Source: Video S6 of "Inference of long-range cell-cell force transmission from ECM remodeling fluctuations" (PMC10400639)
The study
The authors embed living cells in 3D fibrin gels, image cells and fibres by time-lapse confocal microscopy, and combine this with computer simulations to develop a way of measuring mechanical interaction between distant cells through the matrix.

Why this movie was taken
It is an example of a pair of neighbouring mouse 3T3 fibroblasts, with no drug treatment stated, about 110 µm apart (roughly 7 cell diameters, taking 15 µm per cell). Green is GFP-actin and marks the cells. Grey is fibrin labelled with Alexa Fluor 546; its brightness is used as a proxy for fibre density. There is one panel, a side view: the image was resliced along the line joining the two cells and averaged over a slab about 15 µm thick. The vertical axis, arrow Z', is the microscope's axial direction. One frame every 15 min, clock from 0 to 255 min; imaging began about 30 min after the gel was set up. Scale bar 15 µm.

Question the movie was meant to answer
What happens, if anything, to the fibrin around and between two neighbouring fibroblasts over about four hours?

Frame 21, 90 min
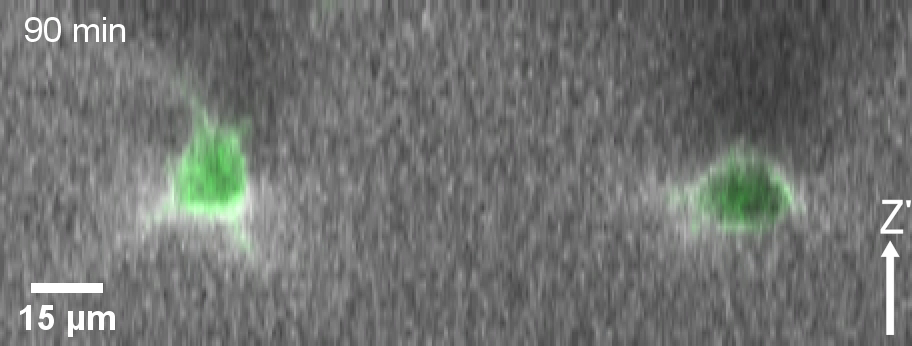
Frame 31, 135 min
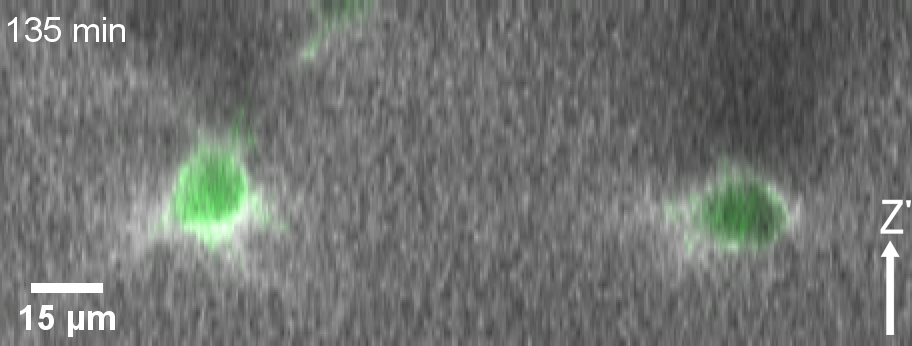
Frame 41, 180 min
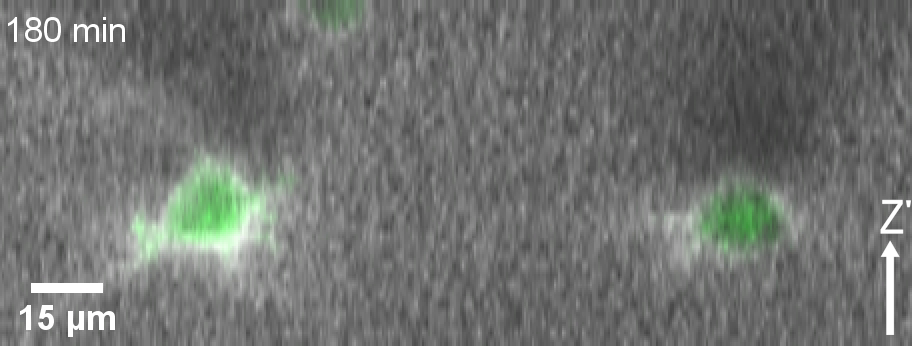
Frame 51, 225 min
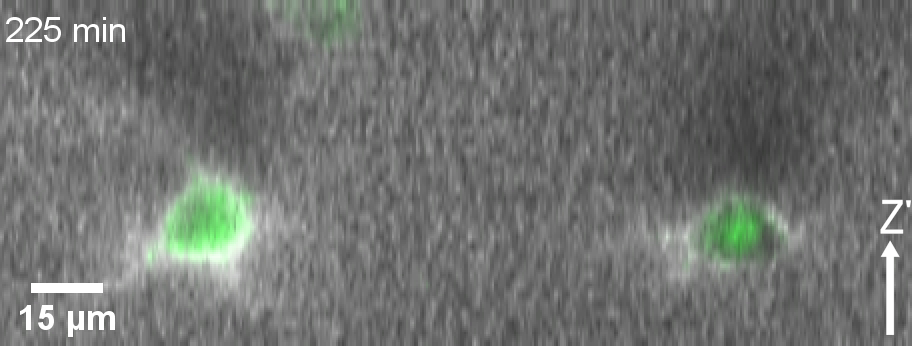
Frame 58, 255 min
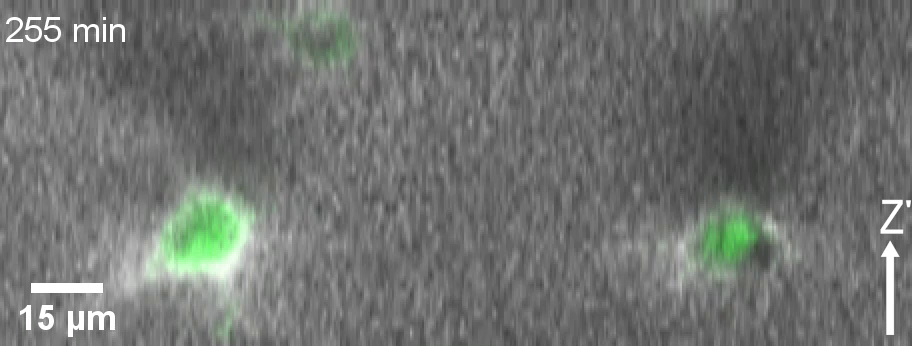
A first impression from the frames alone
Separate protrusions return to nearly the same matrix sites, along fibrin that outlasted the earlier ones. Seen: after the long away-side process shortens, actin-rich tips occupy almost the same place relative to the cell body at 60, 150, 165 and 240 min, by eye from the sheets about 17-18 µm from the body centre and in one direction. The basal process on the neighbour side has a similar length and direction at 60-75 and 165 min, although the 255 min strand points more steeply down. Between visits the away arm is withdrawn (195-210 min) while the fibrin trail stays bright with little GFP-actin. Established: fibrin can deform irreversibly, and fibroblasts adhere to and follow fibres. Inference: one bundle or fibre junction may act as a lasting anchor, so the matrix stores where the cell pulled before and biases the next attempt. A fixed cell polarity, or a thin process left in place but too dim to see, could give the same pattern. Only a few visits in one cell are available.

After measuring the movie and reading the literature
A fibroblast's lasting arm lengthens and shortens
One arm of a fibroblast in a fibrin gel lengthens and shortens in a constant direction without visibly disappearing, and across seven cells new outgrowths did not return to earlier sites clearly more often than chance, so there is no evidence here that the gel remembers where a cell pulled.

The claim that arms return to remembered sites did not survive a count. Across seven cells in four movies, 25 of 47 new outgrowths fell in directions used before, where 23.2 were expected by chance (p = 0.32); with a stricter threshold, 21 of 35 against 17.4 (p = 0.12). In this cell the counts were 1 of 6 and 3 of 6, with about 3 expected. The test is coarse and could miss a weak bias. The decisive tests (membrane marker, full 3D stack, cutting the fibrin) cannot be run on this movie.

What is seen is narrower. The left fibroblast has three directions of outgrowth across 18 time points. On the side away from its neighbour, the four cited tips lie within 8 degrees, at 17.5-20.5 µm from the body centre, more spread than judged by eye. Early and late direction profiles of this cell agree (r = 0.60, rank p = 0.028; 0.055 for the lower half), but arms that never left would give that too.

The away arm did not visibly leave. At its shortest it still reached 13 µm, and actin 12-14 µm out stayed above control directions at all 17 time points after the first. Its outer few micrometres came and went. Because dim green is clipped to black, even that absence is uncertain. Fibrin stayed dense along an arm that was still present, so persistent fibrin needs no memory. That the arm holds the fibrin by pulling is untested.

The basal arm is the one case left open. It nearly vanished at 180-225 min and returned 8-16 degrees off, with about a third of its fibrin rise remaining. That is one event. Fibrin was not raised there before the first outgrowth.

Matrix site and cell polarity cannot be told apart: four tips scatter similarly in both frames and local gel motion was poorly measured. Video S7 looks like a repeat by eye, but brightness fell during the gap, and its left cell lost its directions while fibrin kept its pattern.

The source paper uses this pair for fibrin density between the cells (Fig. 7F-G); Figs. 3 and S13 show no arm tracking. The nearest paper opened, PMC2764386, already describes fibroblasts extending and retracting arms on the spot in collagen. What remains is an ordinary example in fibrin: one lasting arm with a fluctuating tip.

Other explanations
1. Matrix memory: fibrin biases the next outgrowth (about 6% as the main cause).
For: fibrin outlasts outer actin (lag correlation 0.91 against about 0.4); one basal return; small non-significant excess of returns in the other cells.
Against: pooled returns near chance, 25 of 47 (23.2 expected) and 21 of 35 (17.4); in this cell 1 of 6 and 3 of 6 against about 3. Fibrin rank just before an outgrowth was little different for used and unused directions (median 0.62 against 0.54 and 0.59). Basal fibrin was not raised before the first arm; the return was 8-16 deg off after two thirds of the rise had gone.

2. Fixed cell shape or polarity (about 12%).
For: three directions recur in the body frame.
Against: not separable from matrix sites; tip SD 1.6 x 1.3 µm (body) and 1.2 x 0.7 µm (mean gel), four tips only.

3. Arms moving in and out of the 15 µm averaged slab (about 7% alone, likely contributor).
For: detached-looking tips at 165 and 255 min.
Against: no 3D data to test it.

4. Noise, repeated frames, bleaching: rejected for the arm itself.

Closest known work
Nearest: PMC2764386 (passages opened). Fibroblasts in 3D collagen, imaged every 10-15 min, show 'on the spot' protrusive and retractile activity that displaces fibres with little migration. Same: a stationary cell cycling its arms during early gel contraction. Differs: collagen, and the passages read do not measure whether arms return to the same site. What is left as new: only that, in one 3T3 cell in fibrin, one arm's tip cycled in a constant direction.
PMC8956187 (passages opened): single HT-1080 cells reinforce their own contact guidance in collagen; reads migration persistence, not one arm.
PMC13365295 (passages opened): simulated plastic remodelling over retraction cycles polarises cells; no tip tracking.
PMC6946139 (passages opened): protrusion length and matrix displacement in endothelial sprouts; no site reuse in the passages read.
PMC4589685 (abstract only): fibre alignment directs protrusions.

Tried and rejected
Site reuse above chance: not found. Limits of that test: coarse 15 deg tolerance, 47 or 35 events that are not independent, two arbitrary thresholds, S7 brightness changes, automatic body tracking that was not checked by eye for each cell, and no planted positive control, so a weak bias could be missed. Its chance level also treats all directions as equally available. Gel-frame fixed-site test: indecisive, since patch tracking failed in places (1.2-14 µm; lowest match scores 0.22-0.43). Full withdrawal of the away arm: rejected. By-eye 17-18 µm: corrected to 17.5-20.5. S7 as a clean repeat: rejected. Needed and not possible here: membrane marker, unclipped 3D stack, cutting or lysing the trail.

